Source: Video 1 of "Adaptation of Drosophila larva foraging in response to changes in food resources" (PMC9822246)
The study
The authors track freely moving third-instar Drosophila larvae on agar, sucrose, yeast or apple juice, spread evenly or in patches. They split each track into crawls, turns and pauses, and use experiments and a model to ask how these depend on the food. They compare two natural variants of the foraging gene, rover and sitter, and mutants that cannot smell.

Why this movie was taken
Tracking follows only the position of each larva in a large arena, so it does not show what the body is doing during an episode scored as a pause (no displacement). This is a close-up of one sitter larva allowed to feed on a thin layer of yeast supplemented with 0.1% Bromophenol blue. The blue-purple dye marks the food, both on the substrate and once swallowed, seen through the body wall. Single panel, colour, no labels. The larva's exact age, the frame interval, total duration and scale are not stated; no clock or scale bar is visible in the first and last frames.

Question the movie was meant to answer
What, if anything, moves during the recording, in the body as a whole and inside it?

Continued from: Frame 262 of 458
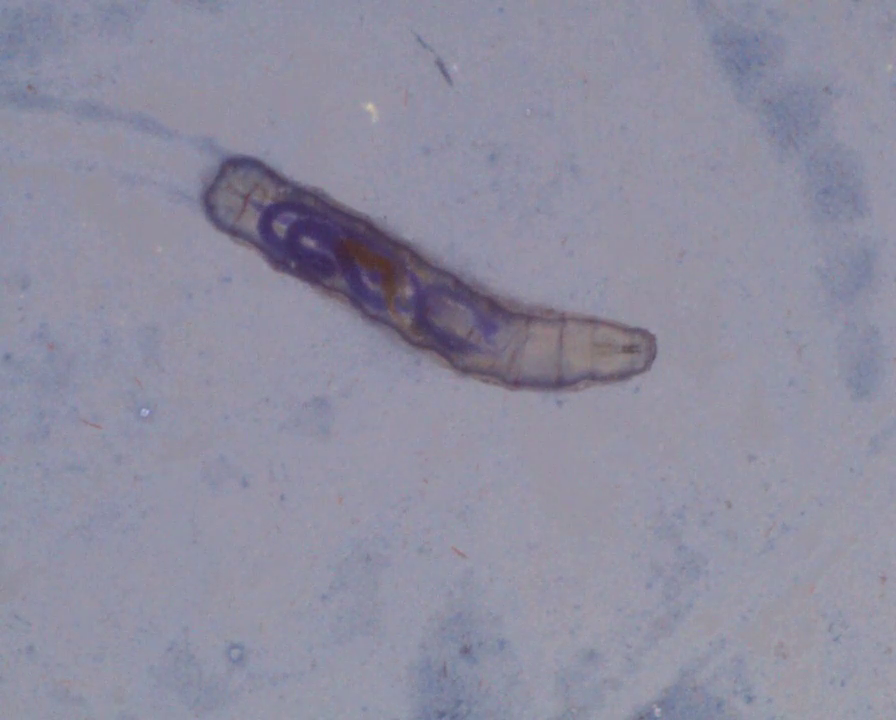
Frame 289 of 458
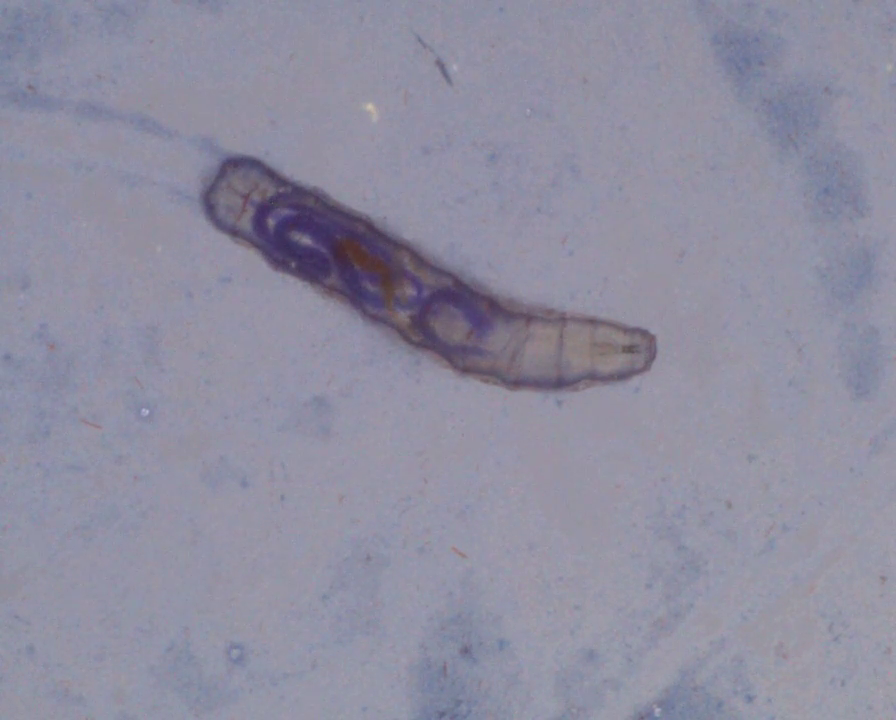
The rear gut coils give back the headward shift of the last note, while the body wall stays still. The rearmost loop advances a little further, holds briefly, then slides gradually tailward, and the thin strand behind it shortens as the space in front of the tail narrows. The return is much slower than the pull, as at the start of the movie, which fits brisk muscle shortening followed by passive relaxation. It gives no evidence of dye passing toward the anus.

While the rear coils relax, the front loop sends its contents back out of the lower bend: dye first thickens the tail-side limb, then the top of the arch and the start of the headward limb, leaving a bold, rounder arch with a thinner lower bend. A contraction of circular visceral muscle travelling along the tube could do this, although the loop's rounding means rolling may add to it. The dye starts back soon after the rear pull peaks, but a link between the two is a guess. The putative acid stretch loses some of its angularity and shifts slightly tailward with the rear coils, suggesting shared pull, and keeps its hue.

The mouth hooks and dye-free front segments still show no feeding, so this remains reversible motility without demonstrated net transport.

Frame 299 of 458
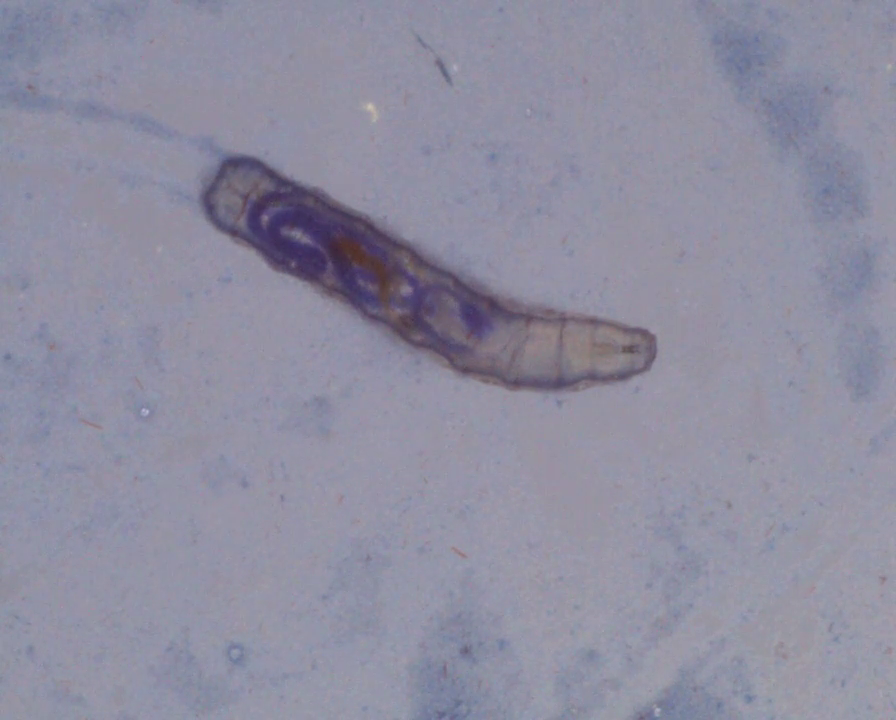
The front gut loop passes its contents along in order toward the headward limb, while the body wall stays still. The bold arch thins first in its tail-side limb and then along its top, as dye builds into an oblique band on the headward side and finally shortens into a compact patch there. This completes the return from the lower bend and is roughly the reverse of the earlier passage from the headward to the tail-side limb, so this stretch can probably be squeezed in either direction by circular visceral muscle. The dense part moves along a loop that keeps much of its outline, so rolling alone explains this poorly, although some tilting is possible.

The rearmost loop slides clearly further tailward, giving back about 2% of body length, and the clear space in front of the tail shrinks. The putative acid stretch changes little in shape and keeps its hue. The two movements therefore overlap in time but differ in kind: a slow relaxation behind and a quick passage of contents in front.

The mouth hooks and dye-free front segments show no feeding, and net transport remains unresolved.

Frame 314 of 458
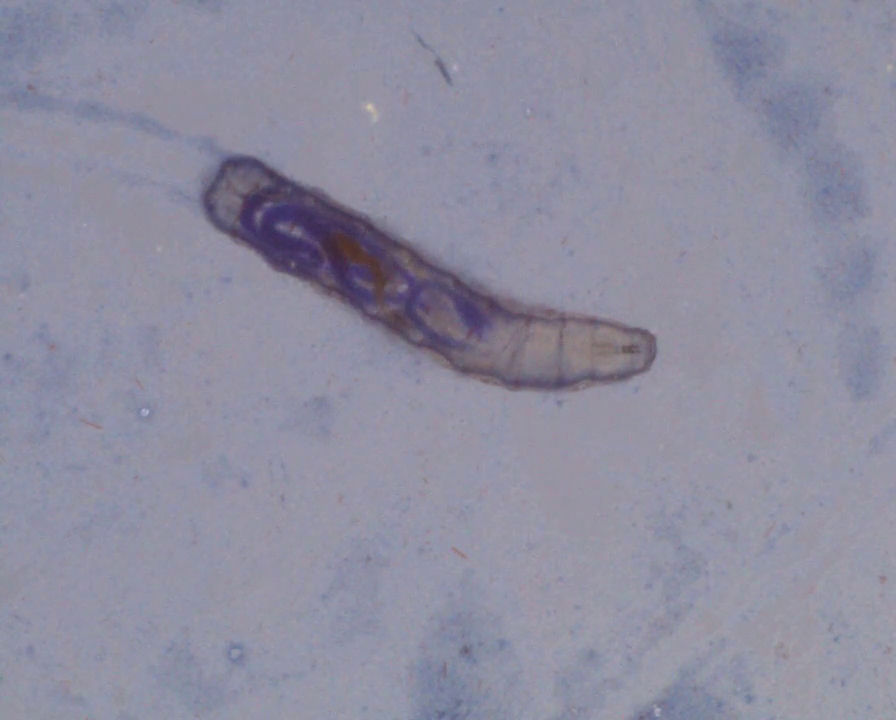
The front gut loop changes its position while its contents stay packed at the headward end, and the body wall stays still. The tail-side edge slides tailward and the loop widens around its pale centre. The compact headward patch lengthens into an oblique band but remains by far the densest part, and the rest of the rim gains little dye. Position again recovers before contents move, as it did after the loop's first narrowing. That order suggests that the loop is first released from a pull and that squeezing of its contents is a separate act, probably of longitudinal and circular visceral muscle respectively.

The rear coils continue their tailward slide, and the rearmost bend now sits close to the tail with little clear space behind it. The putative acid stretch edges the same way and its upper part broadens, keeping its hue. The parallel drift of all three regions fits slack returning to a shared length of gut after the earlier headward pull, though separate relaxations remain possible.

The mouth hooks and dye-free front segments show no feeding, and no dye leaves at the tail, so net transport is still not shown.

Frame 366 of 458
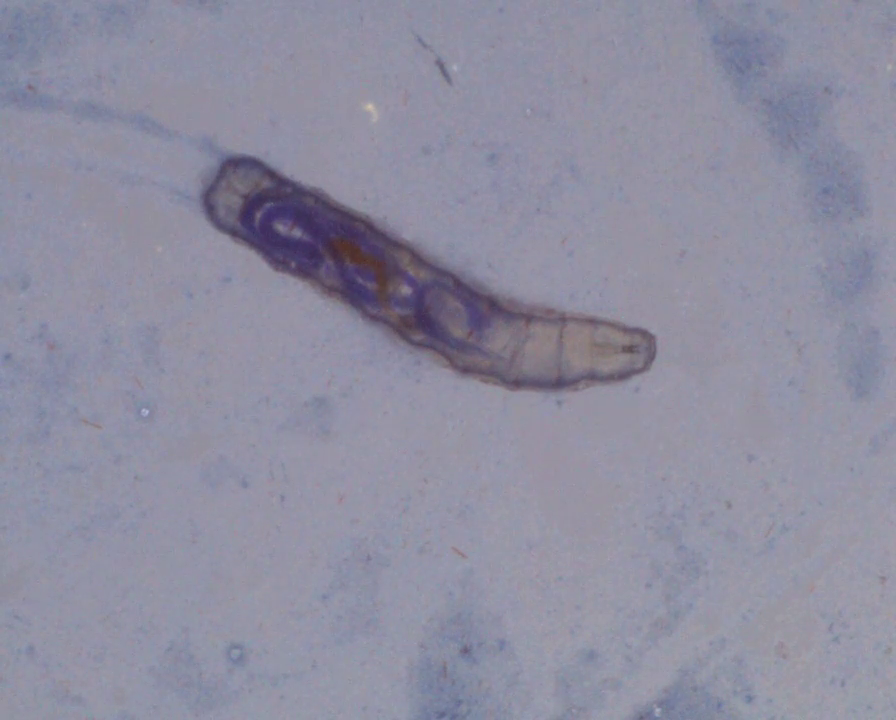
The front gut loop sends its contents out along the rim for a third time, while the body wall stays still. Soon after the interval starts, dye leaves the headward limb, forms a dense arc on the top of the arch, and then descends the tail-side limb to its lower part, where it stays packed for the rest of the interval. The order and speed resemble the two earlier outward passages, which makes a recurrent squeeze by circular visceral muscle more likely than chance rolling. The loop is widest as the dense part passes the top and tail-side limb. It then narrows into a slanted oval as its tail-side edge slides headward, so part of the shape change probably reflects the tube stretching around its contents. A faint dyed streak along the lower bend reaches further toward the front segments; it may be a little dye spreading into an adjoining limb, or that limb turning into view.

The putative acid stretch returns from a broad block to an angular hook, keeping its hue, so its reshaping is also reversible. The rear coils open around a rounder pale gap and partly close again, while the rearmost bend stays near the tail, so its slow tailward slide has ended.

The mouth hooks show no feeding movement, and net transport remains unproven.

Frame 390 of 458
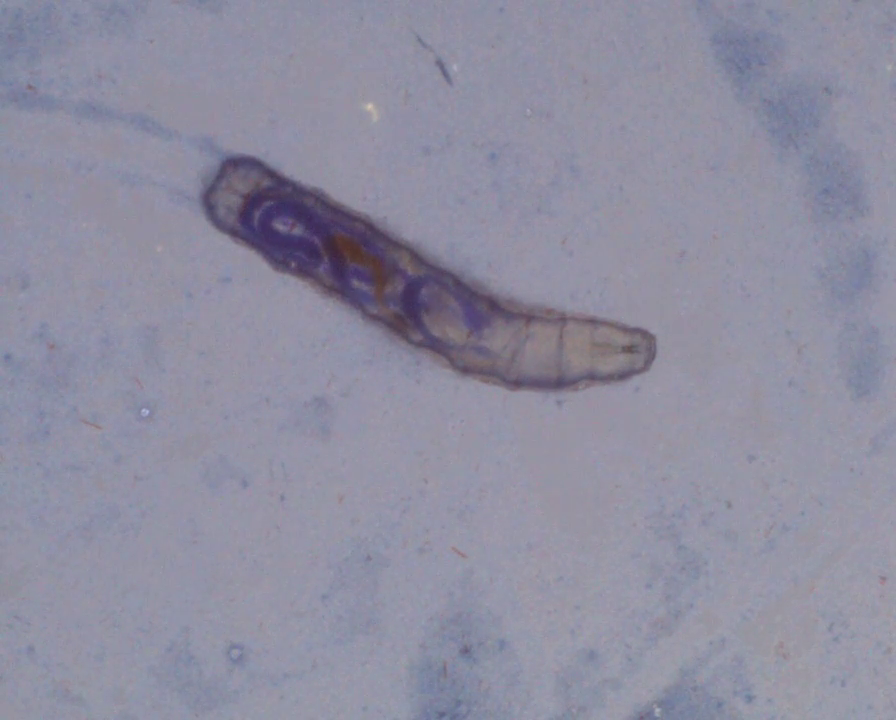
The front gut loop begins to send its contents back once more, while the body wall stays still. For most of the interval dye rests low in the tail-side limb. Late on, it climbs that limb and gathers into a thick, short band beside the top of the arch, leaving the lower bend thin. As it climbs, the limb's tail-side edge slides tailward, covering much of the pale gap that separated it from the neighbouring coil. Contents pushed up by circular visceral muscle would stretch the limb in this way, though rolling or release of the loop could help. A fainter patch on the headward limb stays where it was, so dye is not visibly being driven both ways from the top.

The putative acid stretch broadens at its upper bend but stays hooked and keeps its hue. In the rear coils, the pale gap between the nested bends changes little, and the rearmost bend barely moves, so this activity is regional.

The mouth hooks and dye-free front segments show no feeding; motility continues without demonstrated net transport.

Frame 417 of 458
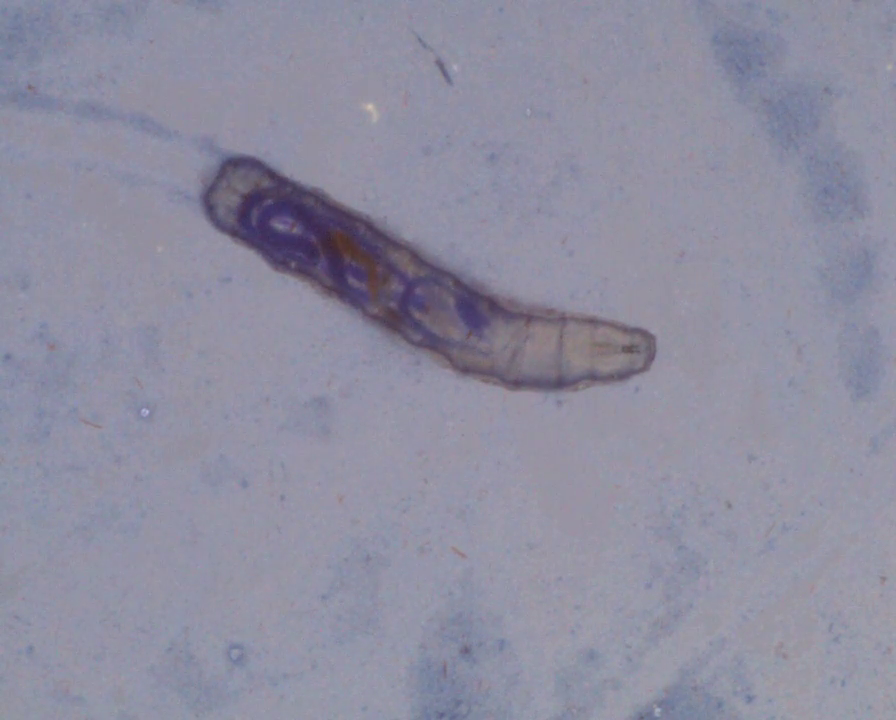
The front gut loop carries its contents round the arch toward the headward end once more, while the body wall stays still. The dense tail-side limb thins first. Dye then lies along the top, draws out into an oblique band on the headward limb, and finally shortens into a compact patch at its end, leaving a thin rim behind. This repeats the ordered headward passage seen before the loop last refilled, so it is probably a recurrent squeeze by circular visceral muscle. The loop's tail-side edge stays roughly in place, which makes rolling a weaker explanation. The faint streak on the lower bend also fades.

The putative acid stretch slims from its broadened upper bend into a narrower hook, keeping its hue. The rear coils change little: the pale gap between their limbs keeps about the same size, and the rearmost bend barely moves. The strong activity is therefore confined to the front loop.

The front segments stay free of dye and the mouth hooks show no clear feeding stroke, so repeated motility still does not demonstrate net transport.

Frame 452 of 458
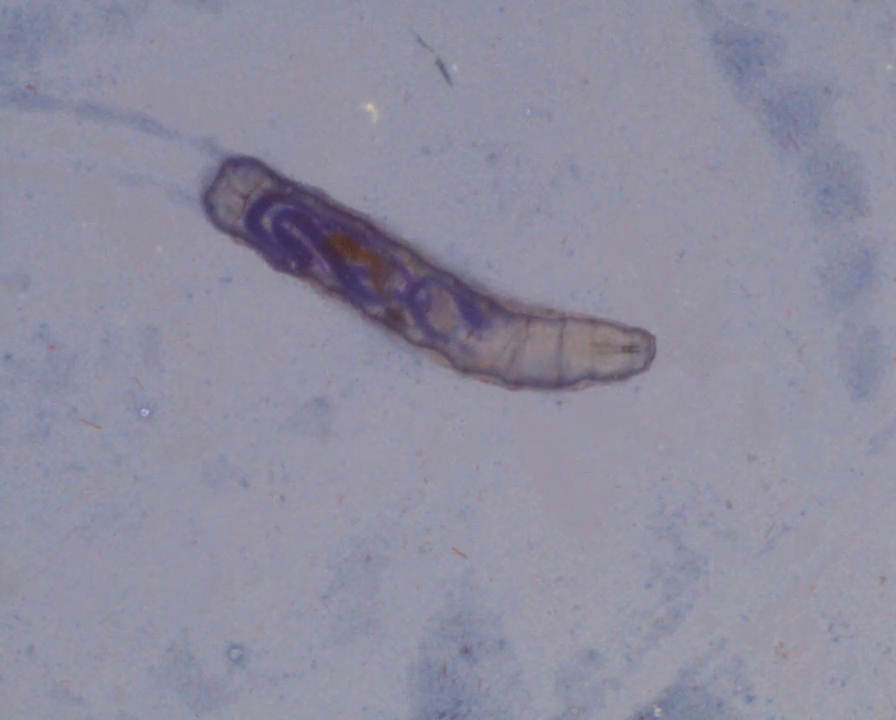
The rear gut coils are drawn headward a third time, and quickly, while the body wall stays still. For most of the interval they sit around a rounded pale gap. Then, within the last few frames, the rearmost bend slides away from the stationary tail, widening the clear space there, and the gap collapses into a slim oblique arc between nested limbs. This resembles the pull at the start of the movie, when the gap also closed to an arc, more closely than the later one, when the limbs parted. Longitudinal visceral muscle is probably shortening again, or coils or attachments further forward are tugging.

The putative acid stretch had already begun to change, its long arm folding into a thicker, more compact angle without losing its hue. The front loop lets its compact headward patch lengthen into an oblique band and narrows modestly, but the dye stays on the headward limb. The regions are therefore active at different times, even if they pull on one another.

The mouth hooks show no clear feeding stroke, the front segments stay free of dye, and none leaves at the tail. This pause in displacement thus contains sustained gut motility, with mixing better supported than net transport.

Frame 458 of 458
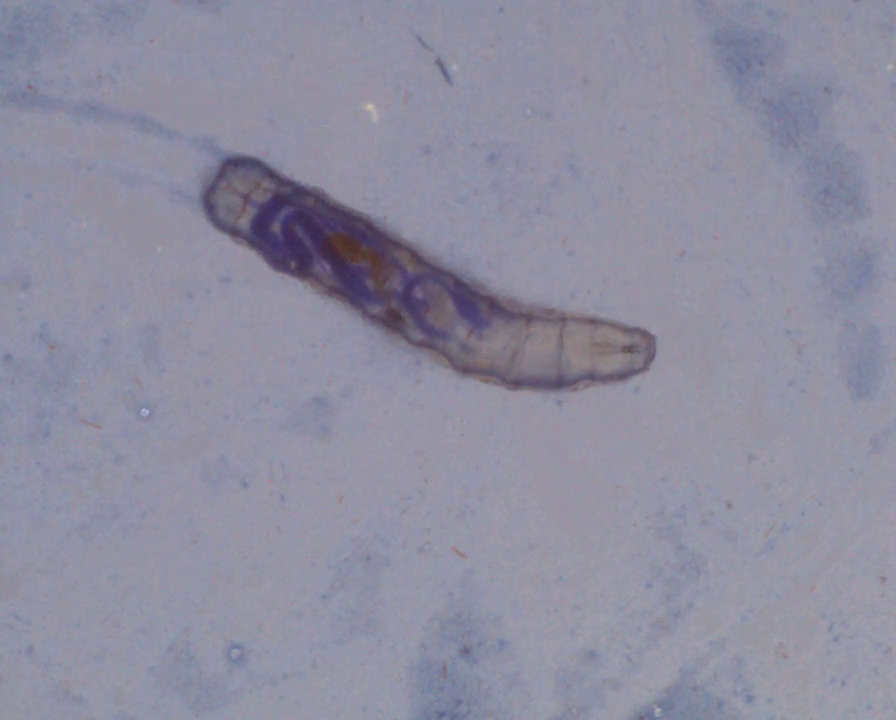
The rear gut coils continue their third headward pull while the body wall stays still. The rearmost bend keeps sliding away from the stationary tail, mostly in the first few of these frames, and the clear space there widens further. The nested limbs crowd together and the pale arc between them becomes more sharply hooked. Repetition of this movement without a body-wall wave fits shortening of longitudinal visceral muscle, or a tug from coils or attachments further forward. The bend has not yet started back when the movie ends, so the full extent of this pull is unknown. The putative acid stretch is pushed or drawn into a slightly thicker, more compact form and keeps its hue, while the front loop changes little.

The space uncovered in front of the tail again shows the branched, undyed strand that stays fixed to the body, probably trachea, and a short dyed strand running from the gut. The dyed strand could be hindgut or a Malpighian tubule; the frames cannot tell.

The mouth hooks show no clear feeding stroke, and no dye leaves the tail. The movie ends with the larva still paused as a crawler but active in its gut, with net transport unproven.

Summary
A larva crawls with body-wall muscle, but visceral muscle moves its gut independently. Here the larva holds its position and curve from frame 1 to 458, with no body-wall wave; only the head tip, with the mouth hooks, creeps back smoothly by about 0.5% of body length. Meanwhile the dyed gut reshapes throughout, in two recurring movements. In the front loop, a dense mass of dye shuttles along the rim. It leaves the headward limb at about 30, 170 and 316, runs over the top into the tail-side limb and lower bend, rests, and returns to the headward limb by about 130, 293 and 412. Each crossing of the arch takes roughly 15–20 frames, with longer rests at the ends. The loop also narrows and widens reversibly (narrow around 125–155, 225–290 and 340–380), partly as its contents stretch it. The rear coils are pulled headward three times (1–15, 250–266, and from 448 to the end), by up to about 5% of body length, with slow returns after the first two. The putative acid midgut bends, bunches and stretches but keeps its distinct hue. Circular and longitudinal visceral muscle probably drive these movements, although rolling and tugging between coils may contribute. Without a frame interval, no rates can be given.

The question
The gut moves and the body as a whole does not. Frames 1, 132, 255, 314 and 458 show nearly the same body outline, while the front loop, putative acid stretch and rear coils differ; 9–17, 262 and 452–458 show the clearest rear shifts. The movie answers clearly that a larva without displacement can have an active gut. It answers only partly what that activity does. Mouth-hook strokes are not seen: the hooks only creep with the head tip. The front segments stay free of dye, and none leaves at the tail. In other work, larvae defecated about every 38 s (PMC4244571), but with no time scale its absence here cannot be judged. The front loop's contents return after each outward trip, which supports mixing over net flow there. One larva, with no crawling comparison, cannot show that pauses generally serve digestion or that the genotype matters.

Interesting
1. The putative acid stretch keeps its hue despite repeated deformation. In other larvae the acid region is about pH 2 between neutral neighbours (PMC4890030), and losing the Dh31 cells at the junction in front of it disturbs contractions there and lets acidified and non-acidified food mix (PMC2933646). Constriction at its ends, local acid secretion, or both could hold the boundary. The persistence is clear; the acid identity is probable. Test: image a copper-cell reporter with a ratiometric pH dye, and block acid secretion or junction contractions.

2. The front loop shuttles one dense mass out and back three times; successive outward trips start 140 and 146 frames apart. A rhythm of squeezes starting from alternate ends of the loop would give this, with a closed bend or valve at each end turning the contents back. I am confident of the shuttle, since the mass passes neighbouring stretches in order, and less so of its cause or of the rhythm, with so few cycles. Test: image calcium in visceral muscle while tracking swallowed beads, with timed frames.

3. The rear coils are pulled headward quickly and slip back slowly, baring a fixed branched strand, probably trachea, and a dyed strand that could be hindgut or tubule. Longitudinal gut muscle is one candidate; another is the thin muscles that tether the larval midgut in front (PMC11584180). The pull is clear; three events about 200–250 frames apart hint at a rhythm but do not prove it. Test: record for longer with muscle, tracheal and tubule markers, and cut or silence the tethers and the visceral muscle separately.

